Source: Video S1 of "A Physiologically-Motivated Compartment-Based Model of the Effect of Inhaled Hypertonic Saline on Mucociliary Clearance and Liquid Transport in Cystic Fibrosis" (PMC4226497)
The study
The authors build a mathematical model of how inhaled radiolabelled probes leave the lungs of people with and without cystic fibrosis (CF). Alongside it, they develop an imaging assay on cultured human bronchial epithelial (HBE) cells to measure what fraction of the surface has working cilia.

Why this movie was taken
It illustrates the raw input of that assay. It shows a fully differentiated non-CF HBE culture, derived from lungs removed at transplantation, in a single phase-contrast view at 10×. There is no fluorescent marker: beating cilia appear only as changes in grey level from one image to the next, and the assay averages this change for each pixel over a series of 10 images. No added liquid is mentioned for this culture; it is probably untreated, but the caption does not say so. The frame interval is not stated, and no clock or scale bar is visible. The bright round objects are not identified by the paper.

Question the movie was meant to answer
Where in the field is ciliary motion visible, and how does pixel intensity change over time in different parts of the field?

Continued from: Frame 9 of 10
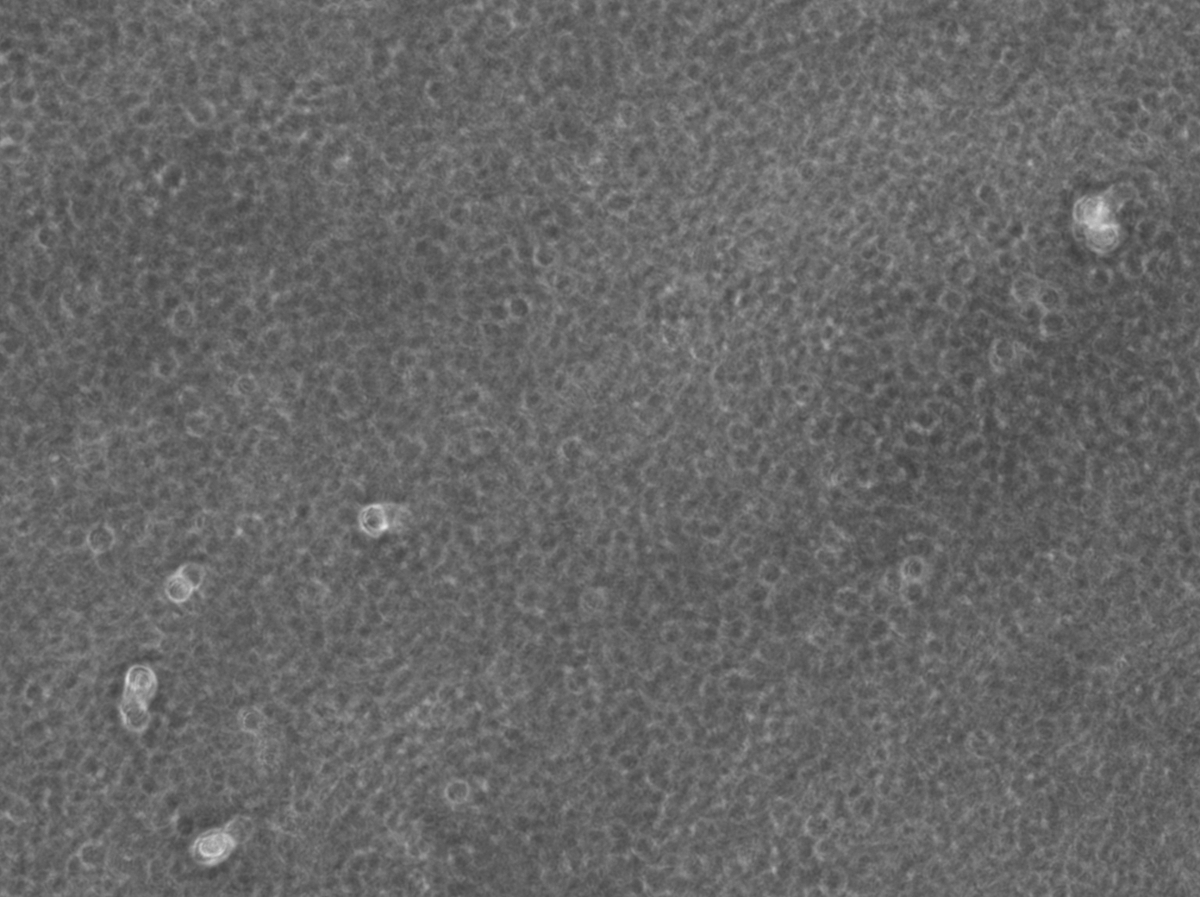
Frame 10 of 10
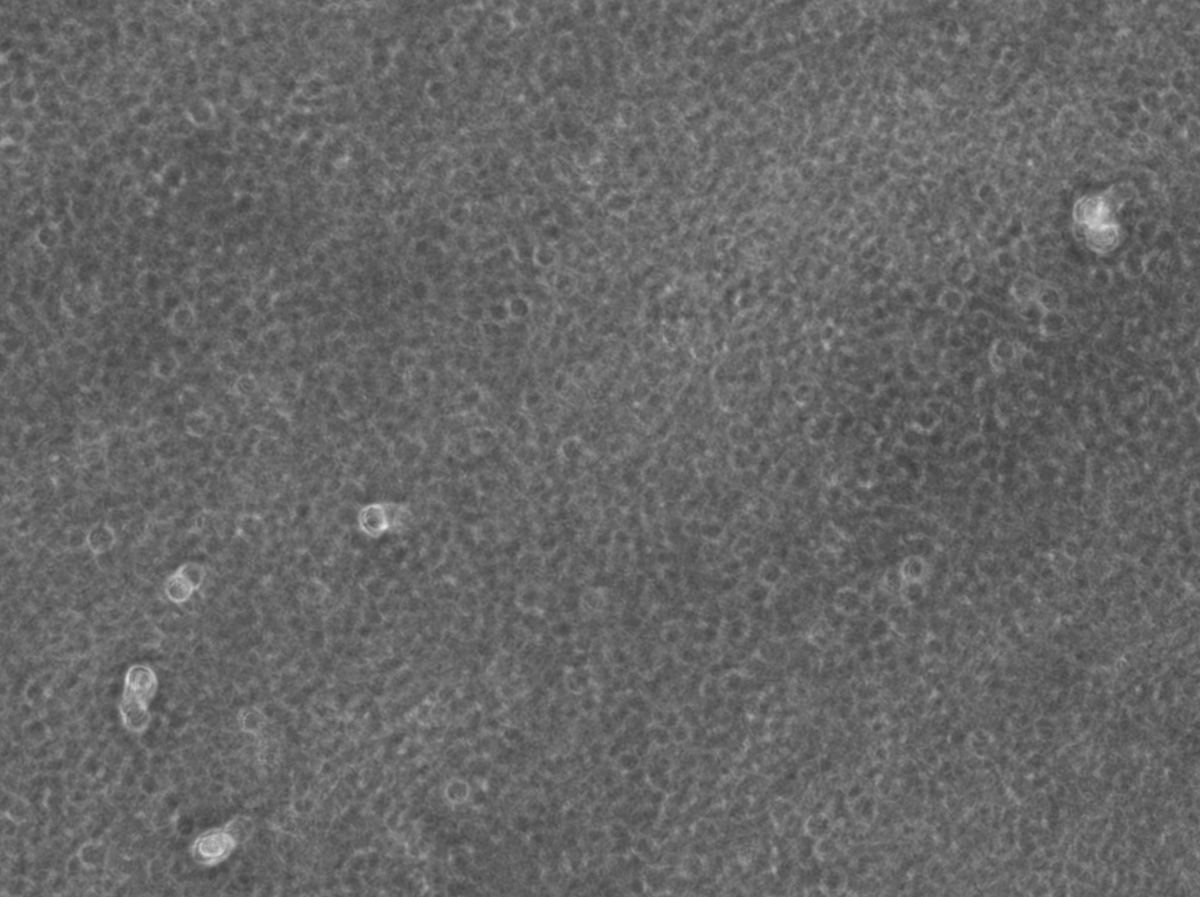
The epithelium ends the series intact, with cilia probably turning its surface layer in several separate swirls. Inward of the clump the texture advances counter-clockwise once more. Across the series it has travelled roughly a quarter of a cell width through much of this swirl, and up to about half in its fastest parts, while the centre has barely moved. Nearer the centre the turn is about half a degree per image, so speed rises with distance from the centre, then dies away toward the margin. On the far side of the culture a single-cell ring sharpens in place as the swirl passes over it.

The short bright border below the clump has faded further, about half a cell width from where it began. The dark-centred outline just beneath the clump, outside the main swirl, is essentially unchanged.

The bright bodies never moved, but all lie outside the swirls. This non-CF culture therefore shows local, circular transport probably driven by cilia. It does not show clearance in one direction.

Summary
In a ciliated airway epithelium, dynein-driven cilia push a hydrated surface layer while junctions and basal cells hold the sheet in place. This non-CF culture fits that picture. The sheet stays intact, and no cell visibly divides or is shed. The first two images are identical. In every later step, texture in several round zones drifts steadily round a nearly still centre. The largest swirl, inward of the large clump, turns counter-clockwise by about half a degree per image near its centre and slows toward its margin. Over the series its texture travels about a quarter of a cell width in much of the zone, and up to about half in the fastest parts. Within the zones, still cell outlines persist beneath the drifting texture, so mucus or liquid is probably sliding over anchored cells. Short borders below the clump travel with the swirl, first brightening to frame 7 and then fading. The bright bodies never move, but they lie outside the swirls. Single cilia and single strokes are not resolved, so beating is inferred from the flow. Without a frame interval, neither speed nor beat frequency can be given.

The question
Largely answered for surface motion, only indirectly for cilia. Motion is concentrated in four zones: the large swirl inward of the clump, roughly 16 cells across; a ring about 10 cells across on the far side of the culture; a swirl about 8 cells across at the edge nearest the single bright bodies; and a small one cut by the field edge beyond the clump. The third turns clockwise and the others counter-clockwise. A patch a cell or two wide just below the clump also drifts. Together the changing pixels cover about 13% of the field. There, intensity drifts progressively: images differ more the farther apart they are, with no return to an earlier pattern and no sign of independent flicker between one image and the next. The centre of the far-side ring and the core of the large swirl change little. Most of the remaining sheet, and the bright bodies, stay constant to within camera noise. The 13% is not the ciliated fraction: flow can move texture over non-ciliated cells, and ciliated cells at a swirl's centre or under still mucus would count as quiet.

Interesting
1. Swirls of opposite direction share one field, separated by still epithelium. In other bronchial cultures, circular domains follow a circular order of ciliary beats, range from a few cells to the whole chamber, and can turn either way (PMC5799192). Sure of the rotation, moderately sure of the ciliary cause. Test: high-speed imaging of beat direction, then acetylated tubulin and MUC5AC staining of the same field.

2. The moving texture could be mucus, liquid ripple or, less likely, cells swirling within the sheet. Mature bronchial layers are normally stationary (PMC7542457), and the still outlines beneath favour a sliding layer. Moderately sure. Test: wash off mucus, add beads, and label cell borders.

3. Several bright bodies carry a fainter companion or tail on roughly the same side, and none is carried. They could be mucus tethers drawn out by earlier flow or paired extruded cells resting on quiet epithelium; an optical effect is also possible. Low confidence. Test: rotate the culture, take a focus series, and stain mucins and dead cells.

